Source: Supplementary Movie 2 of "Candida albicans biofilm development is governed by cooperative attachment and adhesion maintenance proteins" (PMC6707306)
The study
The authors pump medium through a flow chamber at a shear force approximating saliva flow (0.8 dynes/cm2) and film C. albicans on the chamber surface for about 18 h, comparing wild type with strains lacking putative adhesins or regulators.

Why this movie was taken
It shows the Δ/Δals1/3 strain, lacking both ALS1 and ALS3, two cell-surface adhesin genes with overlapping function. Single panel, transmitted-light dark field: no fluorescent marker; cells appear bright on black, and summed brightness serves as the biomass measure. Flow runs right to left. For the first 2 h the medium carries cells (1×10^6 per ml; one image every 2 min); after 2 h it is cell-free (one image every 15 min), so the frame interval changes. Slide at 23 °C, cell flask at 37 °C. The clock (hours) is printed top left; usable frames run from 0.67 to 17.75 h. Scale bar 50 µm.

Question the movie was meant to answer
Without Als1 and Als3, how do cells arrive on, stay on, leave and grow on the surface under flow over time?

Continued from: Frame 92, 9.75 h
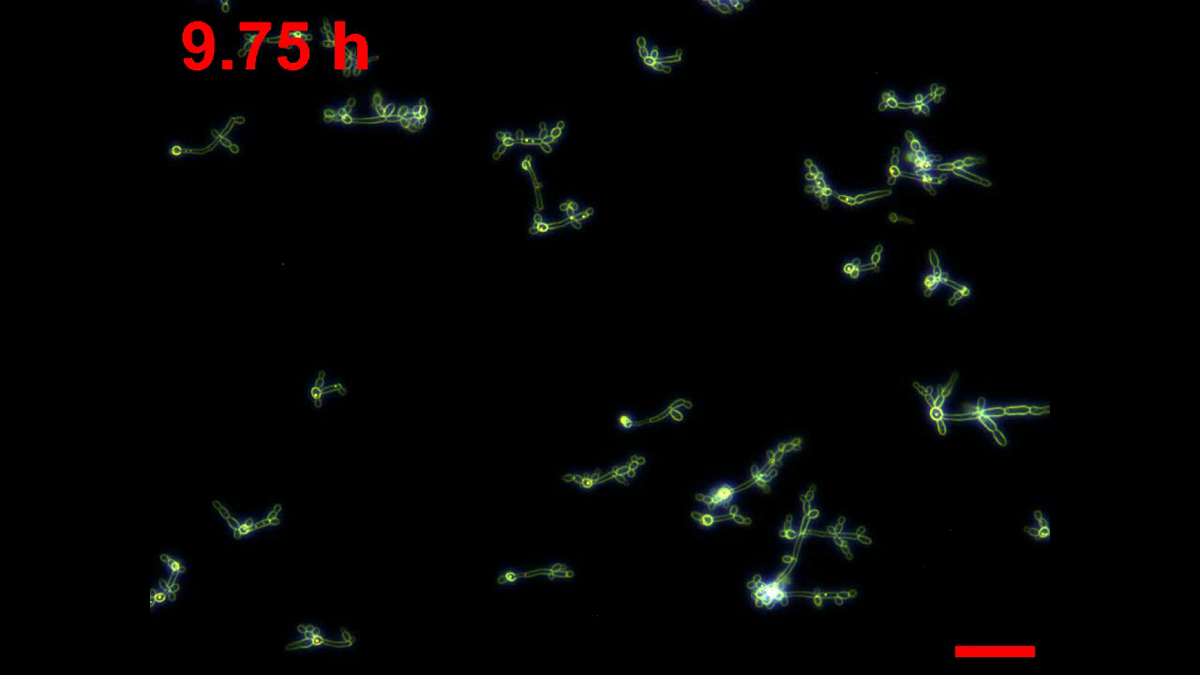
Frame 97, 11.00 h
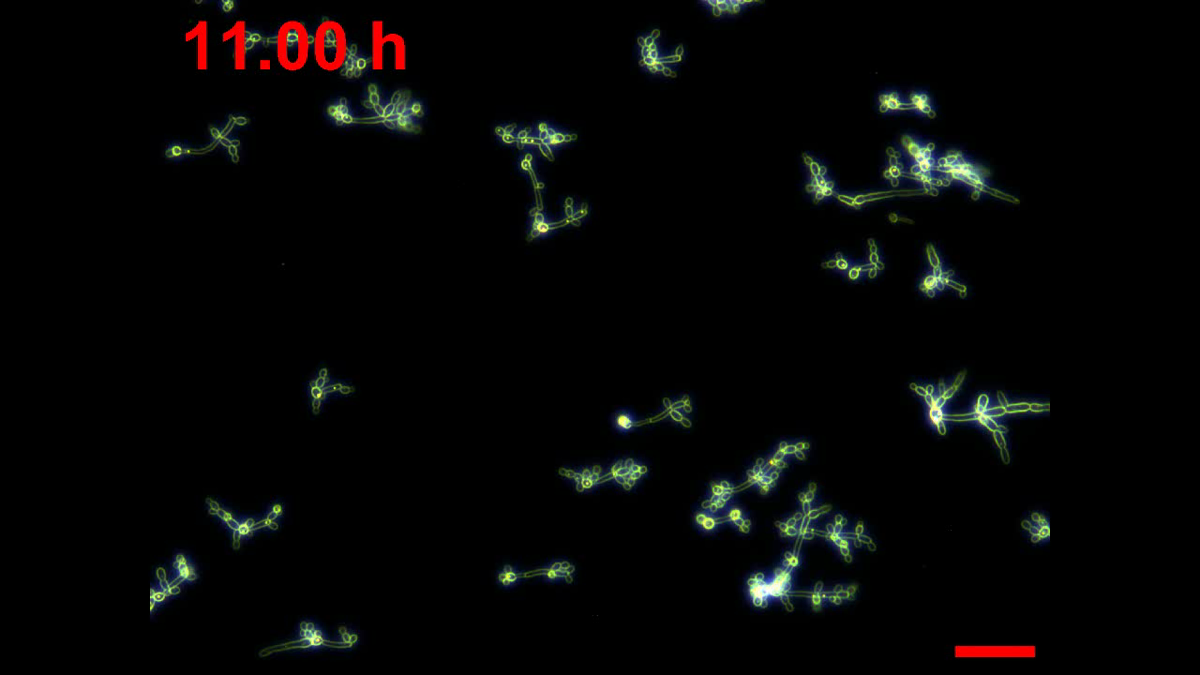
The Δ/Δals1/3 colonies now gain ground: budding resumes on most stripped filaments and I see no whole colony leave, so the surviving founders hold through this interval. Oval daughters refill septal junctions and tips, and several clusters blur as they rise into the flow again.

Filamentation also persists without Als1 and Als3. One narrow upstream tip extends about 25 µm, reaching a neighbouring colony, and a second extends about 20 µm upstream. Another grows about 15 µm downstream, so flow does not dictate direction. My suggestion that 23 °C no longer sustains hyphal growth was too general; individual tips probably follow different programmes.

Shedding continues locally. By 10.50 h one of the raised, dense clusters noted at 9.75 h disappears, exposing the filament beneath, and another colony loses its upstream budded end. In the same 15 min a clump of oval cells appears across the forked filament of the upstream branched colony, far too fast for budding, and is still there at 11.00 h; it was probably shed nearby and caught on the fork. By 10.75 h a yeast swings a few micrometres downstream from its colony, yet remains there at 11.00 h. It may have re-adhered, or may still hang by an unresolved link.

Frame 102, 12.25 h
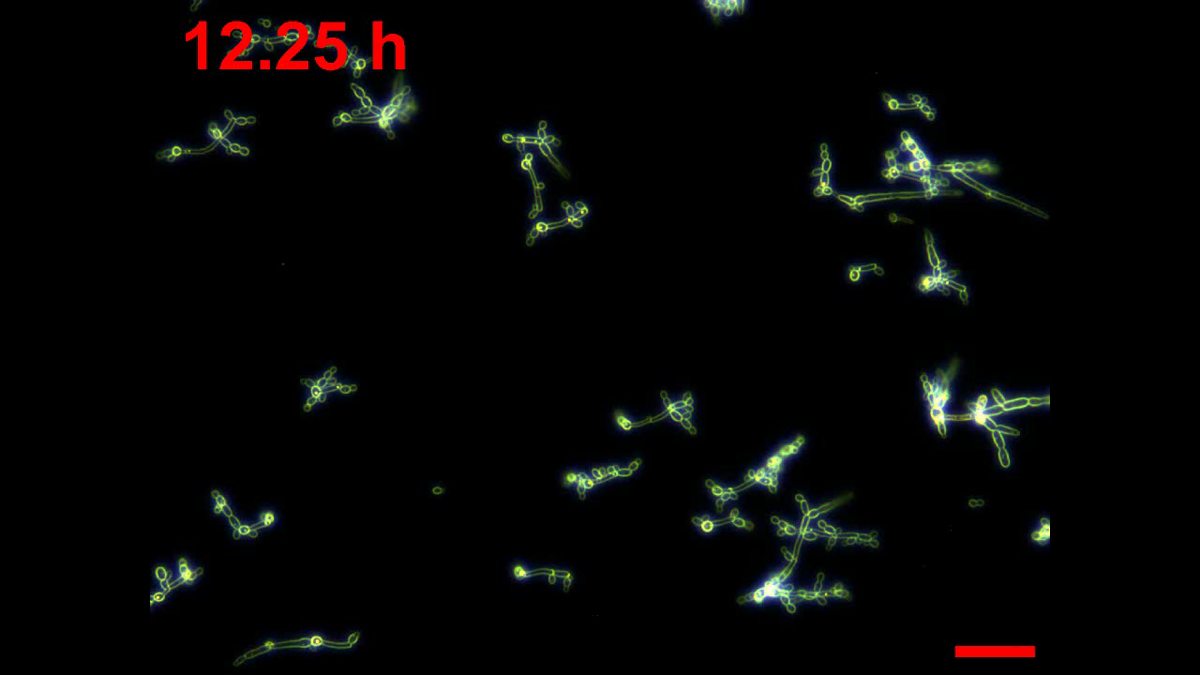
The Δ/Δals1/3 colonies lose ground again, as oval cells are shed while narrow filaments keep lengthening. Several tufts drop buds by 11.25 h. The clump on the upstream fork goes, and so does the yeast that had swung clear of its colony, so neither hold lasted. In that same 15 min, a ball of some twenty oval cells appears on a filament farther downstream, too many to be budded there; it was probably caught, perhaps that very clump. It in turn is gone by 11.75 h, with buds from other tufts. Cohesion without Als1 and Als3 thus survives as contact for half an hour or so, probably because drag repeatedly tests weak junctions.

One colony loses its branches by 11.25 h, and its remaining short filament is gone by 12.00 h, so having held to 11.00 h did not mean lasting anchorage. Since its buds had already gone, extra drag from them was not needed for that failure.

Two tips extend about 15–20 µm, one upstream and one downstream, and another rises blurred into the flow. A loose mother-bud pair appears at 11.75 h and is gone by 12.00 h, and a yeast and a pair appear at 12.25 h. These are probably shed progeny, with lasting re-adhesion still undemonstrated.

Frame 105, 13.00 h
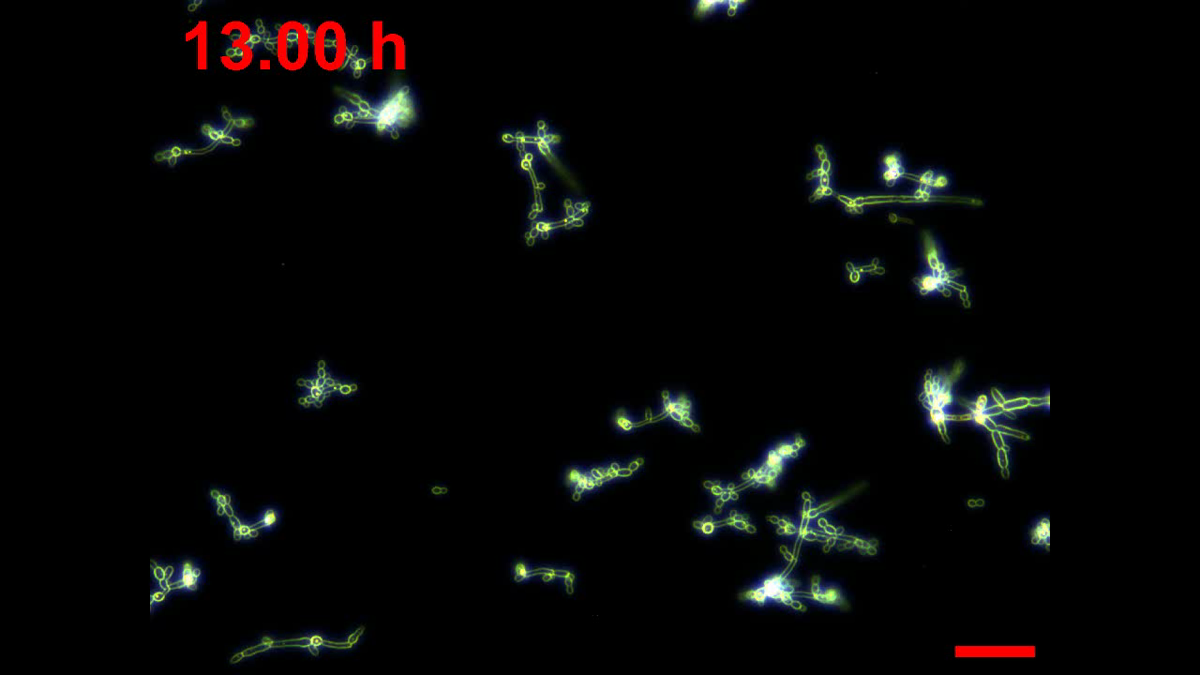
The Δ/Δals1/3 colonies rebuild oval progeny without another field-wide stripping, but anchorage fails at colony scale. The large upstream colony with long branches still stands at 12.50 h and is gone by 12.75 h, uncovering a short budded filament beside it. That filament is a separate founder, seated next to it since before 2 h, so the large colony left whole while its neighbour held. A small budded filament close by leaves by 13.00 h. Extensive filaments therefore did not secure the larger colony, and their drag may have hastened its loss.

The loose yeast and pair seen at 12.25 h both stay put for 45 min, and the yeast gains a bud in place. If they are shed progeny, as seems likely in cell-free medium, re-adhesion does occur without Als1 and Als3, contrary to my earlier doubt; it is rare and of untested strength.

Surviving founders keep budding, and one upper downstream tuft piles up a dense, blurred mass, probably lifting into the flow. The longest remaining tip advances roughly 10–15 µm upstream.

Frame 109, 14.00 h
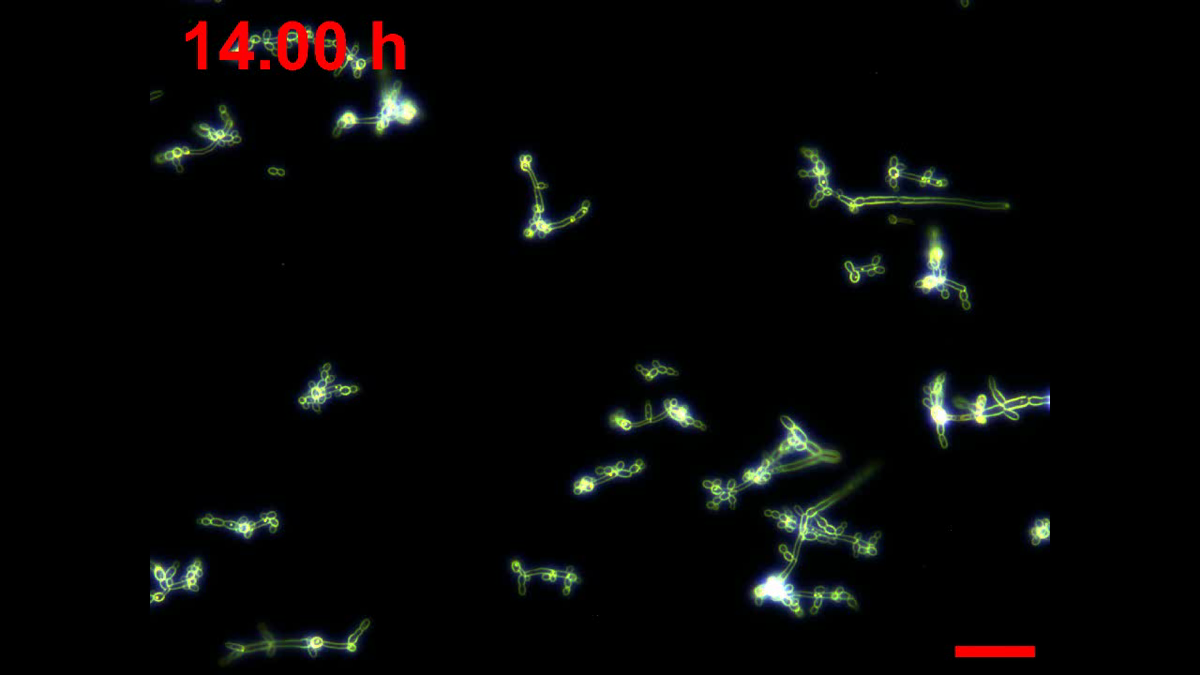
The Δ/Δals1/3 colonies lose progeny in another near-synchronous wave, yet some drifting cells still lodge. Between 13.25 and 13.50 h, one colony sheds its downstream budded end and a raised filament, several dense tufts thin, and a colony at the field margin vanishes, again consistent with a brief rise in drag.

The yeast and pair I took as re-adhered leave in that same wave, so their hold was temporary and weak. By 13.50 h a new pair and a short branched chain occupy bare surface, and both remain at 14.00 h.

By 14.00 h the upstream branched colony has lost a long chain of elongated cells, and a branched filament appears on a colony downstream, far too abruptly for growth. It was probably captured, perhaps that very fragment, so other wall proteins or entanglement can still join colonies. A small founder colony beside it is gone, possibly struck.

The longest tip still advances about 15–20 µm upstream.

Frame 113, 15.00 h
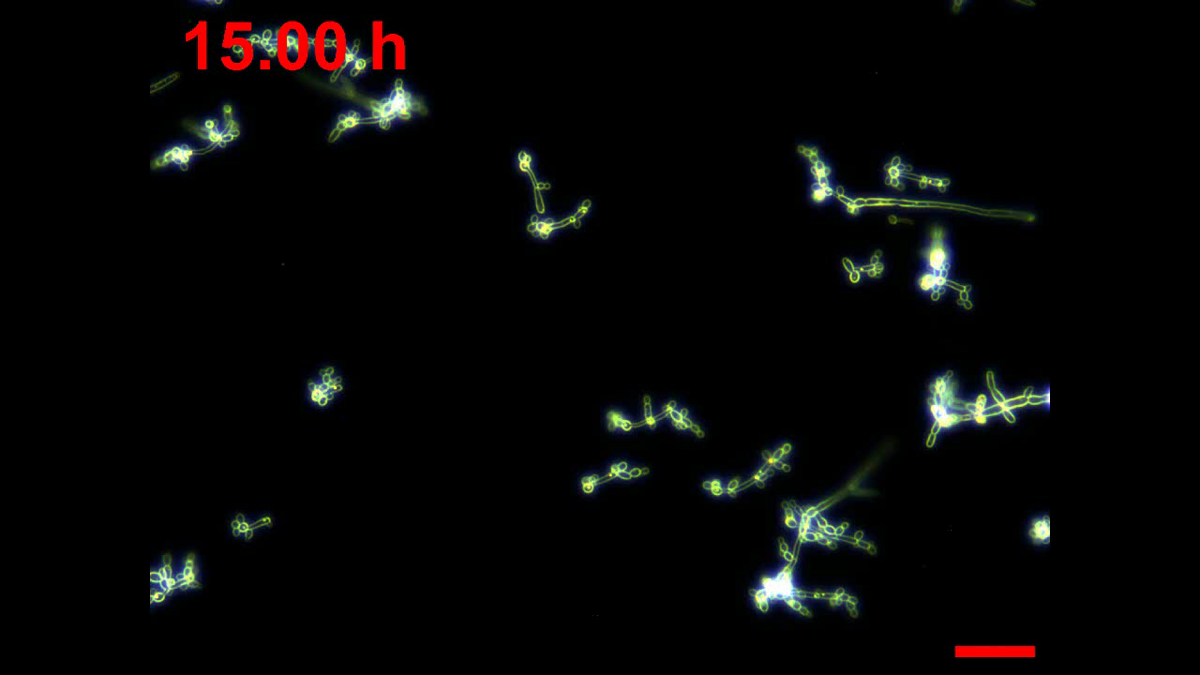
The Δ/Δals1/3 population loses about a fifth of its covered area in one further wave, between 14.50 and 14.75 h. The branched filament I took as captured at 14.00 h shows how such bonds fail: its branches have swung by 14.50 h, and by 14.75 h it is gone while the host's budded founding filament stays seated. My suggestion that other wall proteins or entanglement can join colonies therefore holds only briefly.

The resettled pair and short branched chain leave in the same wave, after at least an hour's hold, as do two established filamented colonies. A surge in drag would explain the synchrony. A smaller colony then sheds its downstream half by 15.00 h.

By 14.75 h a blurred filament abruptly trails downstream from the upper dense tuft, either newly snagged or the tuft's own raised branch pushed over. Growth itself continues: the longest tip gains about 15 µm upstream, and the most upstream colony rebuilds a dense bud mass.

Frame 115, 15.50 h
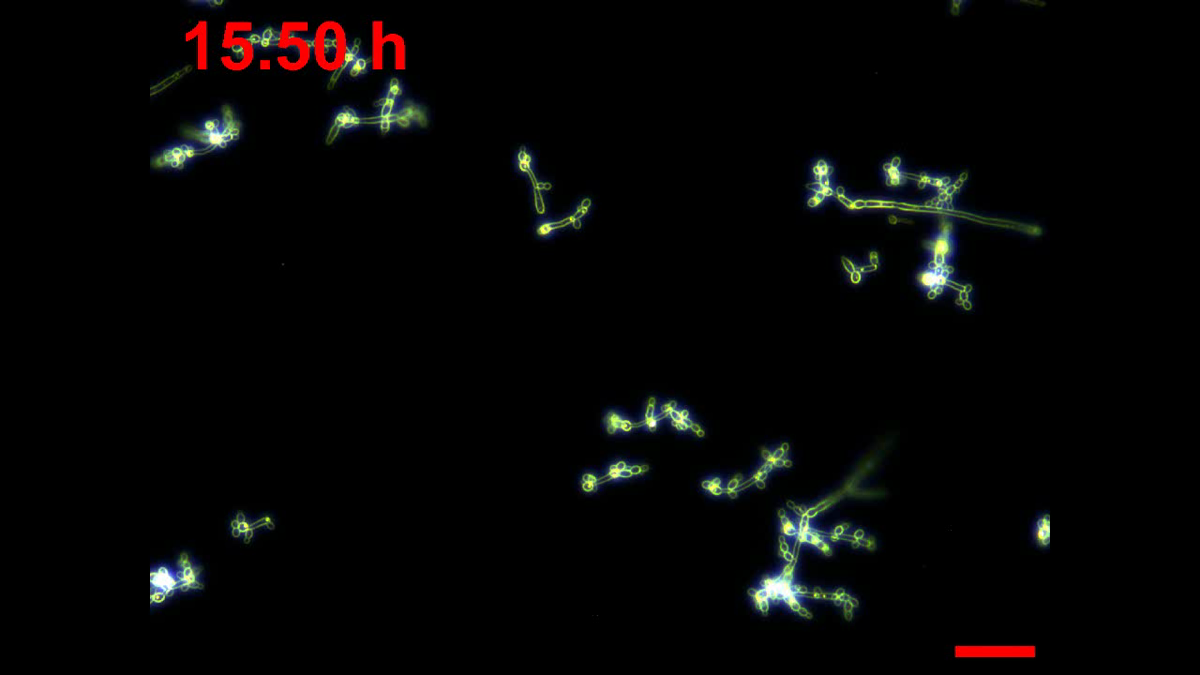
The Δ/Δals1/3 colonies shed heavily again, almost all of it between 15.25 and 15.50 h, when covered area falls by nearly a fifth. The most upstream colony vanishes despite its thick, branched filaments and dense bud mass, and a compact bud cluster far downstream leaves too. Loss of such different architectures in the same 15 min again fits a brief rise in drag, and shows that neither long filaments nor compactness secures a colony.

The upper dense tuft loses most of its bud mass and the blurred trailing filament together, exposing a seated founding filament that keeps one upright chain and a small raised cluster. Their joint loss leaves open whether that filament was snagged or native. A central colony likewise loses buds around its founding yeast.

A budded chain abruptly comes into focus across the longest filament. It is probably the neighbouring tuft's raised chain pushed flat, or a caught fragment, but not 15 min of growth. The longest filament bends slightly and its tip advances only about 5 µm upstream, so growth cannot replace what was lost.

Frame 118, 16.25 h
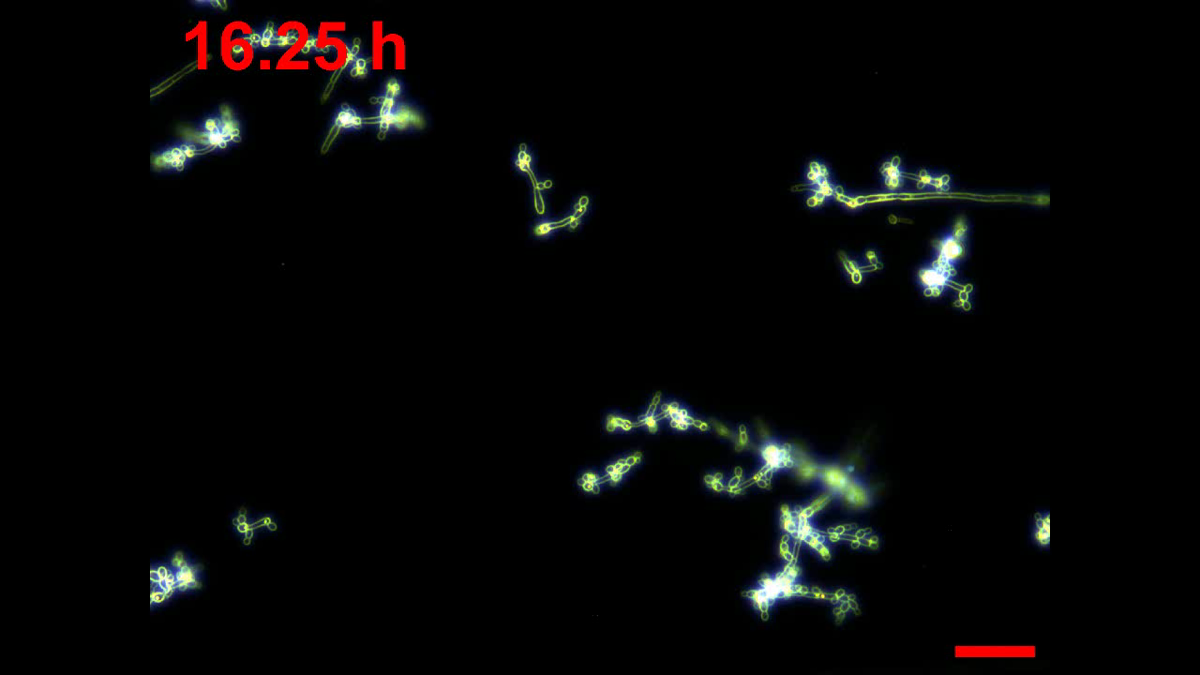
The Δ/Δals1/3 colonies grow quietly until 16.00 h, then by 16.25 h they catch a large fragment as well as losing cells. A bulky, blurred cell mass abruptly spans the raised, forked filament of the largest colony and the upstream end of its neighbour, with loose cells reaching toward a third colony. Growth cannot produce it in 15 min, and the medium is cell-free, so it was probably shed upstream and snagged. The raised fork probably acts as a mechanical trap, needing no strong adhesin, and earlier catches suggest that the hold may be brief.

In the same 15 min, the budded chain crossing the longest filament disappears. That filament straightens along the flow, as if released from a sideways load, while its tip gains at least 5 µm over the whole interval. The far-downstream colony also sheds part of its raised bud pile.

Polarised growth continues elsewhere: one narrow tip extends roughly 5–7 µm downstream, and a budded colony pushes out a new short tube downstream.

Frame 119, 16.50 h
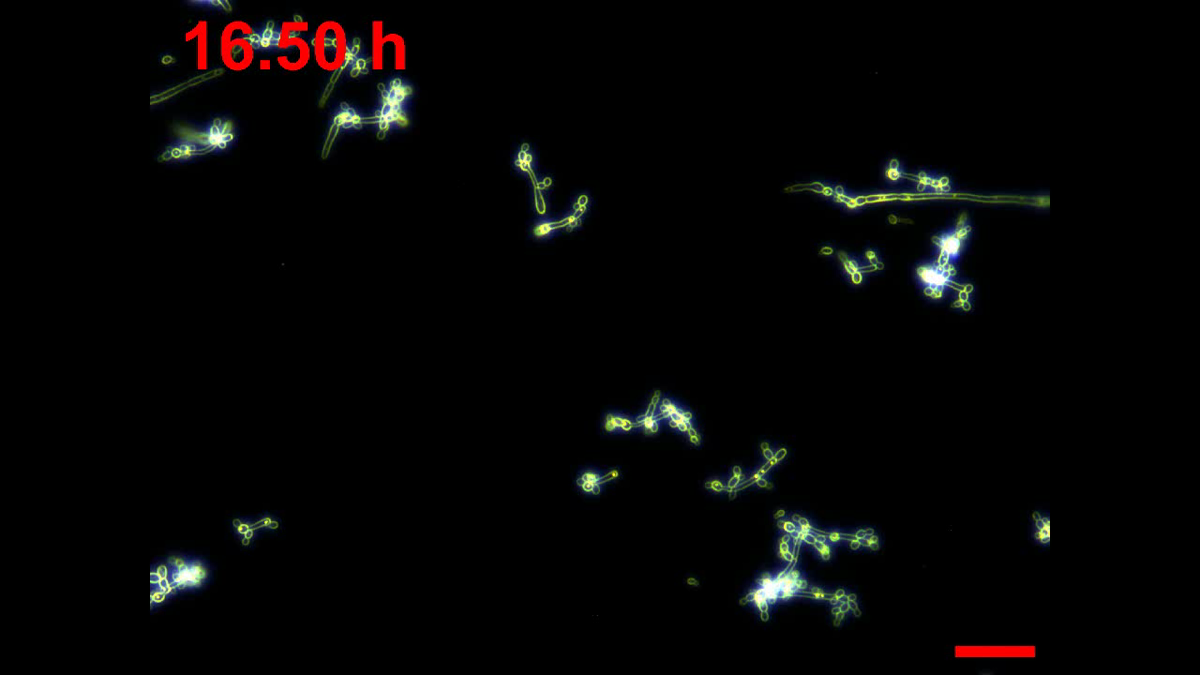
The Δ/Δals1/3 colonies fail to keep the fragment they caught: by 16.50 h the bulky mass is gone, and so are the raised fork that held it and the neighbour's dense upstream buds. The snag therefore probably acted as a sail, passing drag into weak mother-daughter junctions, so the trap I proposed cost its hosts cells rather than building the biofilm. The next colony downstream keeps its budded chain, which swings aside.

The loss reaches beyond the snag, taking nearly a quarter of the covered area, so a field-wide rise in drag probably contributed. The longest filament sheds the bud cluster at its downstream end, exposing a narrow process, and a small tuft is stripped to a few cells on a bare filament. Blurred masses also thin on downstream colonies. I see no whole founder colony leave, so progeny bonds fail before surface anchorage here.

A few single yeasts appear on bare surface, probably shed daughters; one frame cannot show whether they are attached.

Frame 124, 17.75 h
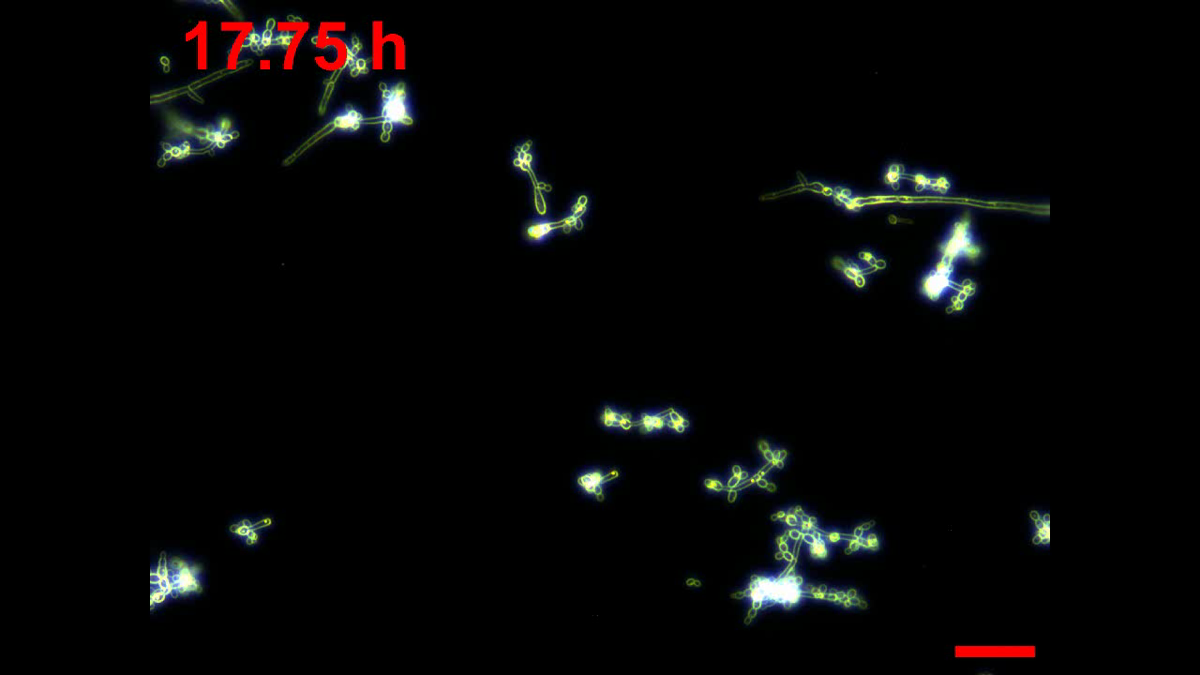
The Δ/Δals1/3 colonies end the movie in a quieter spell of growth, with no founder colony lost. Budding thickens several tufts into raised, blurred masses. Polarised growth also continues: the longest filament's downstream process and a second downstream tube each gain roughly 15 µm, and another tip advances nearly 20 µm upstream.

At least three of the loose yeasts seen at 16.50 h were indeed held. Two gain a bud and stay to the end; a third also buds in place but is gone by 17.75 h. Resettling is therefore possible without Als1 and Als3, but not dependable.

Shedding is now local: one central colony loses its upstream bud chain by 17.00 h and an upright branch by 17.50 h. The longest filament swings sideways at 17.50 h and returns by 17.75 h, so much of its length is probably free, pivoting near its budded downstream end.

Across this movie, arrival and growth persist while cohesion and lasting retention fail, leaving scattered tufts. The paper's wild-type movie ends with about four times the covered area, in merging clusters of yeast; its founders bud with few tubes, so cell form differs as well as Als.

